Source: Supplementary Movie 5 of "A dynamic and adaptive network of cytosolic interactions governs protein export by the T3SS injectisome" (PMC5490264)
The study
The authors tag soluble components of the type III secretion system (the injectisome, a needle-like machine that exports effector proteins) in live Yersinia enterocolitica and study where they are, how they move and what they interact with.

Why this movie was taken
It belongs to a set in which two labelled components, YscQ and YscL, are each imaged at three exposure times (100, 40 and 15 ms). This one shows EGFP-YscL at 40 ms exposure, one frame every 120 ms; 16 frames would span about 1.8 s if none were removed. YscL is described as a negative regulator of the system's ATPase. The fusion replaces the normal gene on the virulence plasmid. The single greyscale panel is taken to be EGFP fluorescence: brighter means more EGFP-YscL. The crop is very small (30 by 43 pixels), with no printed clock or scale bar. Whether the bacteria were in secreting or non-secreting medium is not stated for this movie.

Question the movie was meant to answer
How is EGFP-YscL fluorescence distributed in the bacterium, and what, if anything, changes from frame to frame at this exposure time?

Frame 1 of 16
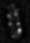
This is probably a single Yersinia enterocolitica cell, whose injectisomes span both membranes and export effector proteins through a needle. In other work, YscL links YscQ, the core of the pods beneath the export gate, to the ATPase YscN, forming a cytosolic complex with YscK. This complex is thought to help select and load cargo. In Yersinia, YscQ has been shown to exchange between injectisomes and a cytosolic pool, so "soluble components" may also work away from the machine. Because EGFP-YscL replaces the native gene, its signal should report YscL at near-native levels. The rapid series asks whether YscL stays put or moves within about two seconds.

Here much of the visible YscL is concentrated in roughly seven or eight foci along both long sides and toward the ends of the cell, as expected for membrane-anchored injectisomes. One lateral focus is far brighter than the rest, probably several neighbouring machines unresolved by light microscopy, as Yersinia injectisomes are known to cluster (PMC10769875). The dimmer polar foci may hold fewer copies or lie out of focus. Between foci the cell is only faintly above background. That does not rule out a sizeable mobile pool: the rim around the cell is darker than the background, so the image has probably been sharpened, which would suppress diffuse YscL, and fast molecules would blur within 40 ms. One frame cannot show whether the foci are stable, or whether the machines are secreting.

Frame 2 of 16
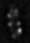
Over about 120 ms, most of the concentrated YscL stays where it was. The brightest lateral focus, the two foci along the opposite side, the mid-cell focus and the dim one near the pole beyond the brightest focus all persist, as expected if their YscL is bound to injectisomes held in the envelope.

The half of the cell away from the brightest focus behaves differently. One focus of the close lateral pair, the one nearer mid-cell, fades into a diffuse patch while its neighbour remains, a faint patch appears across the cell from that neighbour, and the peak of the weak polar signal falls by about half to a thin haze. The earlier count of seven or eight anchored foci is therefore least secure in this half. Some of this dim signal may be YscL in mobile cytosolic complexes. YscQ turnover at injectisomes has a half-time of one to two minutes, depending on whether they secrete (PMC4295842), so wholesale exchange is an unlikely cause of the fading. With so few photons, noise, EGFP blinking or slight defocus could also explain it, and one interval cannot decide.

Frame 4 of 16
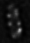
Over these two intervals, about 240 ms, the cell keeps two kinds of YscL signal. The five foci noted earlier hold their places with only small fluctuations, which strengthens the case for YscL docked at envelope-anchored injectisomes. The brightest one stretches slightly toward the nearby pole, compatible with several unresolved machines whose relative signals fluctuate.

In the other half, the faded member of the close pair sharpens again beside its neighbour. The earlier note was therefore too quick to drop it from the count: YscL may have stayed docked there while its signal dipped. The faint patch across the cell has gone, and weak signal returns near the pole, shifting toward one side.

These changing patches could be mobile YscL complexes: at an assumed 1 µm²/s, a complex would typically move over half a micrometre between frames and blur within each exposure. Noise or defocus could look similar, and no single particle can be followed.

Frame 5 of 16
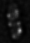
Over this single 120 ms interval, YscL keeps its anchored pattern while the weak signal in the cell's other half rearranges again. The same five foci hold their places, as expected if YscL is docked at envelope-held injectisomes. The mid-cell focus dims slightly, and the brightest one becomes compact again, so its earlier stretch was probably just fluctuation and is weak evidence for separate machines there.

In the other half, the pair member nearer mid-cell fades into a tail while its partner brightens. The patch near that pole, which had returned by frame 4, loses its peak and spreads into a thin haze that is still above background, and a faint arc appears in the cell interior between the pair and the opposite focus. Such come-and-go signal would suit mobile YscL complexes, and bleaching alone would not have let the polar patch return. Whole-cell focus drift is less likely because the other foci stay sharp, but photon noise or a local tilt remains possible. No complex can be followed from pole to interior.

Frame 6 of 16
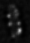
YscL in the five persistent foci stays in place over this 120 ms, consistent with docking at envelope-held injectisomes. The mid-cell focus and the two on the opposite side brighten, while the dim focus near the pole beyond the brightest one weakens. Bleaching cannot produce that mix, and gain or loss of YscL need not be involved, since photon noise or small focus changes could be enough.

The weak signal rearranges again: a broad patch returns at the opposite pole and the interior arc disappears. This recurrence still fits a mobile YscL pool, though no transfer can be traced. The close pair resolves into two dim foci: the member nearer mid-cell has its own peak again after fading into a tail, while the outer one loses the brightness it had just gained. Two weak docked sites whose signals fluctuate would explain this.

The brightest focus again extends toward its nearby pole. I dismissed that stretch too quickly at frame 5; its return on the same side hints at a weaker neighbouring machine, or mobile YscL passing there.

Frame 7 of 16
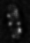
YscL again stays docked at the five persistent sites over this 120 ms, while the weak signal between and around them redistributes. The mid-cell focus and the opposite focus nearer the far pole dim a little, no more than the flicker seen before, so this gives no evidence of YscL leaving the machines.

In the cell's other half, the polar patch thins to a faint haze. The close pair merges into one band with a dim extension into the interior, toward the opposite focus. A similar arc appeared at frame 5 when the polar patch faded, which would suit mobile YscL moving between pole and interior, but two coincidences in such dim signal prove little.

The brightest focus becomes compact again, and a faint patch now lies beside the dim focus near its pole. This makes the fixed neighbouring machine I suggested at frame 6 less likely, and mobile YscL or noise more likely. Whether the same molecules moved there cannot be told.

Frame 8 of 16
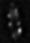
YscL stays docked at all five persistent sites over this 120 ms. The brightest focus gains slightly and the mid-cell one dims to its lowest level so far, neither of which shows YscL binding or leaving.

The fifth site, near the pole beyond the brightest focus, changes shape most: its dim signal smears along the cell and its peak shifts very slightly toward mid-cell, while the faint patch beside it fades. The shift is no larger than this site has shown before and its total signal barely changes, so photon noise or mobile YscL passing a weak docked site is likelier than YscL leaving.

In the other half, the merged band is just separable again into two members near their earlier positions, the outer one brighter, which favours two docked sites with fluctuating signal. Haze between this pair and the opposite focus reaches its strongest so far, just as the polar signal shrinks to a faint patch at the tip. Pole and interior have varied in opposite directions through most of the series to this point, as a small mobile pool might. Both signals are dim, however, and no transfer can be followed, so chance remains possible.

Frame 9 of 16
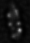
YscL stays docked at the five persistent sites over this 120 ms. At the fifth, near the pole beyond the brightest focus, the signal gathers into a clearer peak nearer the pole, so the smear at frame 8 was probably a fluctuation around a weak docked site. The mid-cell focus brightens while the brightest one dims, which is flicker rather than evidence of YscL exchange between them.

Weak YscL signal now appears in the interior of this half, as a faint patch away from the docked foci and as haze between the brightest and fifth foci. In the other half, the interior haze thins, the close pair merges again and the polar-tip patch strengthens and shifts toward the pair. The rearranging signal is therefore not confined to one half, which weakens local tilt as a full explanation and would suit a cell-wide mobile pool. The interior patch is barely above background, however, so noise remains possible.

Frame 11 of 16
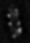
YscL stays docked at the five persistent sites over these two intervals, about 240 ms, while weaker signal rearranges between them. The fifth site, near the pole beyond the brightest focus, first blurs into a band reaching toward the brightest, then returns as a compact focus at nearly its old place. That recovery fits a weak docked site with mobile YscL passing nearby, though noise could do the same. The brightest focus dims a little and ends with a shoulder toward the cell interior. Earlier stretches pointed poleward, so the changing direction argues further against one fixed neighbouring machine. The mid-cell focus holds, then dims within its usual flicker.

In the other half, the close pair weakens into a broad band, with haze spreading toward the opposite focus, while that focus stays compact. Mobile YscL would fit, but some haze could be defocused YscL at machines on the cell's upper or lower surface, an explanation I underweighted earlier.

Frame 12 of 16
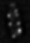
YscL stays docked at all five persistent sites over this 120 ms, and the brightest focus regains signal and loses its shoulder toward the interior. That shoulder was therefore short-lived, more like passing YscL or noise than another fixed machine. The recovery also shows that the dimming up to frame 11 was not simply bleaching.

In the other half, the close pair resolves again into two dim foci near their earlier places, further support for two weakly labelled docked sites. Haze between the pair and the opposite focus thins while a broad patch reappears at the polar tip. Apart from that patch the faint signal drops across much of the cell, by about 7% in all, although the foci together do not dim. The defocused surface machines I proposed at frame 11 now explain the haze less well, since a fixed source should not fade while neighbouring foci stay sharp. Selective loss of dim signal could mean fewer mobile complexes in focus or partial bleaching of them, but it does not show YscL binding at the foci.

The polar patch now sits closer to the tip than at frames 4 and 6. A single docked site should hold its place as the other foci do, so mobile complexes visiting the pole are a better guess, perhaps because the nucleoid leaves more free cytoplasm there. The patch is too dim to exclude noise, and no transfer from the haze can be traced.

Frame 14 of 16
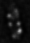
YscL stays docked at the five persistent sites over these two intervals, about 240 ms, while weak signal elsewhere again fails to hold a shape. The mid-cell focus dims slightly, then brightens beyond its starting level, and the brightest focus only changes outline, so neither shows YscL binding or leaving. The fifth site dims and blurs but keeps its place. A faint patch beside it resembles the one at frame 7, so mobile YscL may revisit that region.

In the other half, the polar patch spreads into a thin haze and nearly vanishes within two frames. This argues further against a docked site at that pole and fits mobile complexes better. The close pair merges, with more signal in its inner part, then only the outer member stands out above a faint tail. Such reversals are faster than the known minute-scale YscQ exchange, so photon noise or passing YscL over weak docked sites is likelier than turnover. Haze reappears in the interior beside the opposite foci, but no transfer from the pole can be traced.

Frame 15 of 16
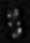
YscL remains docked at the five persistent sites over this 120 ms, while dim signal regroups around the weaker ones. The mid-cell focus dims clearly and the opposite focus nearer the far pole dims slightly as the fifth focus brightens. That mix argues against simple bleaching but stays within the flicker seen before, so it does not show YscL moving between machines.

In the far half, both members of the close pair brighten strongly, the inner one from a faint tail and the outer one to about its highest level in the series, while the trailing haze toward mid-cell shrinks. The repeated return at this place supports two weak docked sites, although the inner peak now lies close to its partner, so noise or passing YscL could be shifting its apparent position. The polar haze is almost gone, further weakening a docked polar site.

A faint bridge now joins the brightest and fifth foci, replacing the side patch I suggested at frame 14 was a revisited region. Mobile YscL between the machines would fit, as would overlapping blur from the two foci.

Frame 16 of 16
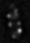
YscL stays docked at the five persistent sites over this last 120 ms, while the weak signal around them rearranges once more. The brightest focus gains signal and tightens as the fifth and mid-cell foci dim, again flicker rather than evidence of YscL passing between machines. The bridge joining the brightest and fifth foci breaks up into faint haze, so it was no lasting structure.

In the far half, both members of the close pair dim but remain discernible, haze spreads from the inner one toward the opposite focus, and a faint polar patch reappears. I leaned too heavily on that patch's disappearance at frame 15: it recurs, but too weakly to separate mobile complexes from a flickering site.

Across the roughly 1.8 s series, the cell shows stable YscL at probable injectisomes plus dim, changing signal that would suit a mobile cytosolic pool. Noise remains an alternative, and neither exchange at the machines nor their secretion state can be read from this movie.

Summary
Yersinia injectisomes are anchored in the bacterial envelope. In other work, YscL links the ATPase YscN to YscQ on their cytosolic side, and both YscL and YscQ also occur in mobile cytosolic complexes (PMC9769973). In what is probably one cell, EGFP-YscL kept five persistent foci along the sides and near one pole from 0 to about 1.8 s (assuming no frames were removed). This fits YscL docked at injectisomes. Each focus flickered, but their summed signal was unchanged from start to end. The focus near the pole beyond the brightest one smeared at about 0.84 s (frame 8) but kept its place.

In the other half, a close pair of dimmer foci repeatedly merged and separated, probably as two weak docked sites. Faint signal at that pole was visible at 0 s, a thin haze at 0.48 s (frame 5), back at 1.32 s (frame 12) and faint at 1.8 s. Interior haze also rearranged. Dim signal across the cell fell by roughly 12–14%, mostly after about 1.1 s, while the foci did not. Mobile YscL complexes could explain the rearrangement, but photon noise accounts for much of it, and the dark rim around the cell suggests sharpening that would accentuate it.

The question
The movie answers this partly. The distribution is clear: YscL is concentrated in peripheral foci of unequal brightness, with much weaker visible signal between them and at one pole. Frames 1, 5, 8, 12 and 16 show five foci holding their positions, so their YscL is stably localized over about 1.8 s at this exposure. Sharpening means that the mobile fraction cannot be judged from the faint interior.

What changes is mainly the dim signal: the polar patch (frames 1, 5, 12), interior haze (5, 8, 16) and close pair (5, 12, 16). Fluctuations across the cell grow with about the square root of brightness, as photon noise does. The polar patch varies only modestly more than that predicts. This is compatible with a mobile cytosolic pool but does not prove one, because no complex can be tracked. The movie cannot give a diffusion rate, exchange at injectisomes or secretion state.

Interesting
First, one site keeps far more YscL signal than any other throughout. It could hold several unresolved injectisomes or one machine with more YscL. I am confident of the inequality but favour clustering only moderately; injectisome clusters are known in this species (PMC10769875). Super-resolution imaging with a labelled membrane-ring protein, such as YscD, would count machines and YscL per machine.

Second, faint signal recurs at one pole without staying, and it tended to be weak when the nearby interior haze was strong. That opposition was marked in the first eight frames and weaker afterwards, and the regions were chosen after seeing the movie, so it may be chance. Mobile complexes may move between pole and interior, or a weak site may flicker, though the patch does not hold one position. My confidence is low. Nucleoid staining, single-molecule tracking and dead-cell or fixed-cell noise controls would help; tracking without YscQ or YscK would test whether the complex matters.

Third, the close pair and the fifth focus vary in shape more than the other foci. They may be partly occupied machines, or dimness alone may make them noisier. Confidence is low. Co-imaging a stable ring protein would locate the machines, FRAP would measure YscL turnover, and photon-matched simulations would give the expected noise.

